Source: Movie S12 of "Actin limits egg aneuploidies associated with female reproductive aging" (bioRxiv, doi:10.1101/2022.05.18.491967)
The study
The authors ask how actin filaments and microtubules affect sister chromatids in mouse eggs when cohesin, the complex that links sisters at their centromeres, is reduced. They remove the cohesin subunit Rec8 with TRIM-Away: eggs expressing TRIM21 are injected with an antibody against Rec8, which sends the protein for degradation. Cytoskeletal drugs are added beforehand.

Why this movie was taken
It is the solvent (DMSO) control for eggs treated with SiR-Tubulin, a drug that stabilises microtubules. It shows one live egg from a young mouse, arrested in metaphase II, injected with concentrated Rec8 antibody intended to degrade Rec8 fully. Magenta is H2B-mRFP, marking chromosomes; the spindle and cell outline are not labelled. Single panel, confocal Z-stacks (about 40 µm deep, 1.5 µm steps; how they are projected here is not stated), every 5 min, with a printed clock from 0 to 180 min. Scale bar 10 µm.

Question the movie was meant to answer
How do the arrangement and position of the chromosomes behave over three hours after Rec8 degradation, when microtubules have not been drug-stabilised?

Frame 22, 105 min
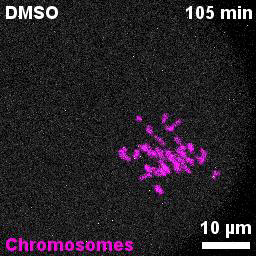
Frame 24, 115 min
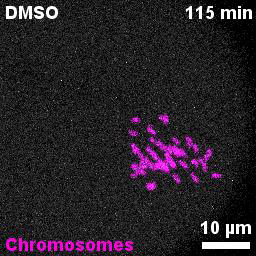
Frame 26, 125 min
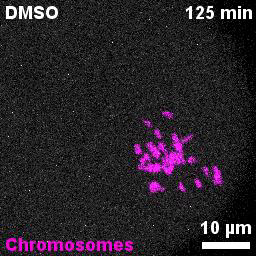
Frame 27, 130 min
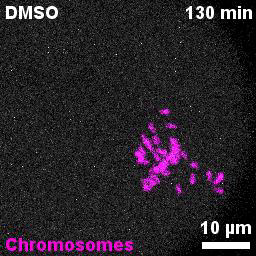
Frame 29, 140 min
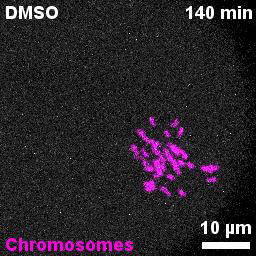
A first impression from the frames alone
A compact chromatin clump stays at one place for over an hour while its neighbours keep moving. Frames: a dense H2B-mRFP body sits just outside one flank at 105-115 min. A compact body, later a small clump, is at nearly the same site in almost every later frame to 170 min and probably at 180, wandering only about 2-3 µm. It starts as one rounded body and looks larger and multi-part from 120 min, as if chromatids joined it. Many neighbours move several µm, turn or leave over this time. My notes recorded its stillness only around 140 min. Inference: these chromatids may be anchored (a focused microtubule site, the cortex, or actin), may still be cohesive, or may lack the attachments that move the others. Different chromatids occupying one site in turn would also look like this and would point to a fixed structure there.

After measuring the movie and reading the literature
A chromatid clump lingers at the plate's rim
In one mouse egg depleted of the protein that holds sister chromatids together, chromatin occupies one roughly 2.5 µm patch at the side of the spindle in all 16 frames over 75 minutes, but it jitters about as much as its neighbours and merges with them at times, so no special anchor is needed to explain it.

What could not be tested comes first: this movie has no tubulin, kinetochore or depth signal, so pairing, attachment and identity of the bodies are open.

After Rec8 is removed from this metaphase II egg, single chromatids spread along the spindle. The first reader saw a compact body at the lower-left flank hold still from 105 min while others moved, and suggested an anchor, residual cohesion or missing attachments.

The site is real. Chromatin peaks there in 16 of 16 frames, within 2.5 by 1.9 µm; random rotation of the rim bodies gives a best site of at most 0.81 in 95% of trials. Its track is the most confined of those started together.

Several measurements limit the claim. The body is separate from the main mass in only 11 of 16 frames (9-13 by threshold). Its steps, about 0.85 µm per 5 min, are like other bodies'. Shuffling frames leaves its confinement unchanged, so a persistently occupied place is shown, not one persisting object. Other sites also linger, at the upper rim (0.88) and right end (0.81). It grows from about two to about three isolated-body equivalents, perhaps by contact or overlap.

Position gives the simplest account. The chromatin set keeps steady side edges, about 7 µm out, precisely across the axis inferred from chromatid orientation, and this matches the original plate. The clump is 6 µm out, inside that width, and within 3 µm of the centre plane in 12-15 of 16 frames, though beyond 2 µm in 7. The authors' rotated stills place it at the bottom of the plate. Ordinary chromatids at the rim of the central zone, held sideways by the spindle's width and lengthwise by realignment or two-pole attachment (inferred), are most likely (55%); successive occupants or overlap come next (25%). Against it, the upper rim was fuller off the centre plane than on it.

No separate rim site lasted in 0 of 2 comparable controls lacks an exception: neither S9 nor S10 shows one, although one S10 rim held chromatin in 15/16 frames. Chance in one egg therefore remains open.

The paper shows the clump in Fig. 3f unremarked and measures speed only for chromatids leaving the equator. Its realignment data, equatorial retention of paired sisters and persistent merotelic or lateral attachments already cover this kind of behaviour. The original z-stack with labelled kinetochores would settle it.

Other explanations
(a) Different chromatids occupying or overlapping at one projected site in turn (about 25%; can coexist with the best explanation). For: time-shuffling leaves the confinement unchanged; joined to the mass in 5/16 frames; apparent mass jump at frame 25. Against: fairly steady shape and size when separate. Needs the z-stack.
(b) A dyad or small group with residual cohesion or sticking (about 12%). For: 1.7-2.0 isolated-body equivalents at first, about 3 later. Against: growth looks like a second body touching; no kinetochores; projected H2B intensity is a rough count.
(c) Anchor at a pole, minor aster, cortex or actin structure (about 5%). Against: not at the ends of the spread (about 9 µm each way); visible egg edge on the right about 19 µm away; cortex above or below not excluded; ordinary step size.
(d) Unattached chromatids resting beside the spindle (about 3%). Against: inside the original plate width, ordinary jitter; not directly testable.
(e) Imaging artefact: effectively excluded (clear contrast, 16 frames).

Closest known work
Nearest: PMC9858517 (opened by passages), the published form of the source; same movies, chromatid scatter, realignment and cycling between sides. What is left as new is only an unremarked single-egg detail, one rim site occupied for 75 min.
PMC3149067 (opened by passages): human cells in long metaphase arrest; single chromatids scatter while paired sisters stay at the equator; different cell type, cohesion only partly lost.
PMC6168270 (opened by passages): fly metaphase; isolated chromatids cycle through attachment and detachment, partly cohesive ones oscillate less; no fixed site described in those passages.
PMC6680117 (opened by passages): mouse meiosis II; about 20% merotelic or lateral attachments persist at metaphase II with cohesion intact; a possible reason for central chromatids.
PMC12618256 (opened by passages): REC8 degradation in mouse eggs, scattering of single chromatids; no confined clump in those passages.
PMC10014578 (abstract only): actin-driven chromosome clustering before spindle assembly in human and pig oocytes; a different stage.

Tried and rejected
Pole or aster anchor: disfavoured by position. Visible cortex: about 19 µm away in projection. Low mobility: rejected, ordinary step size. Stage drift or focus: confinement similar relative to the chromatin centroid; dip precedes the window. Mean squared displacement levelling off at about 1.5-2.8 µm² at 40-50 min: not used as proof, as a greedy tracker cannot prove identity. Optimal-assignment linking did not give one track for the clump through the window. A fixed 38-degree axis placed the clump closer to the equator than the data-derived axis does; the claim was narrowed. A body near the site in frames 16-18 was merged in the mass by 19-20, so earlier continuity is not claimed.

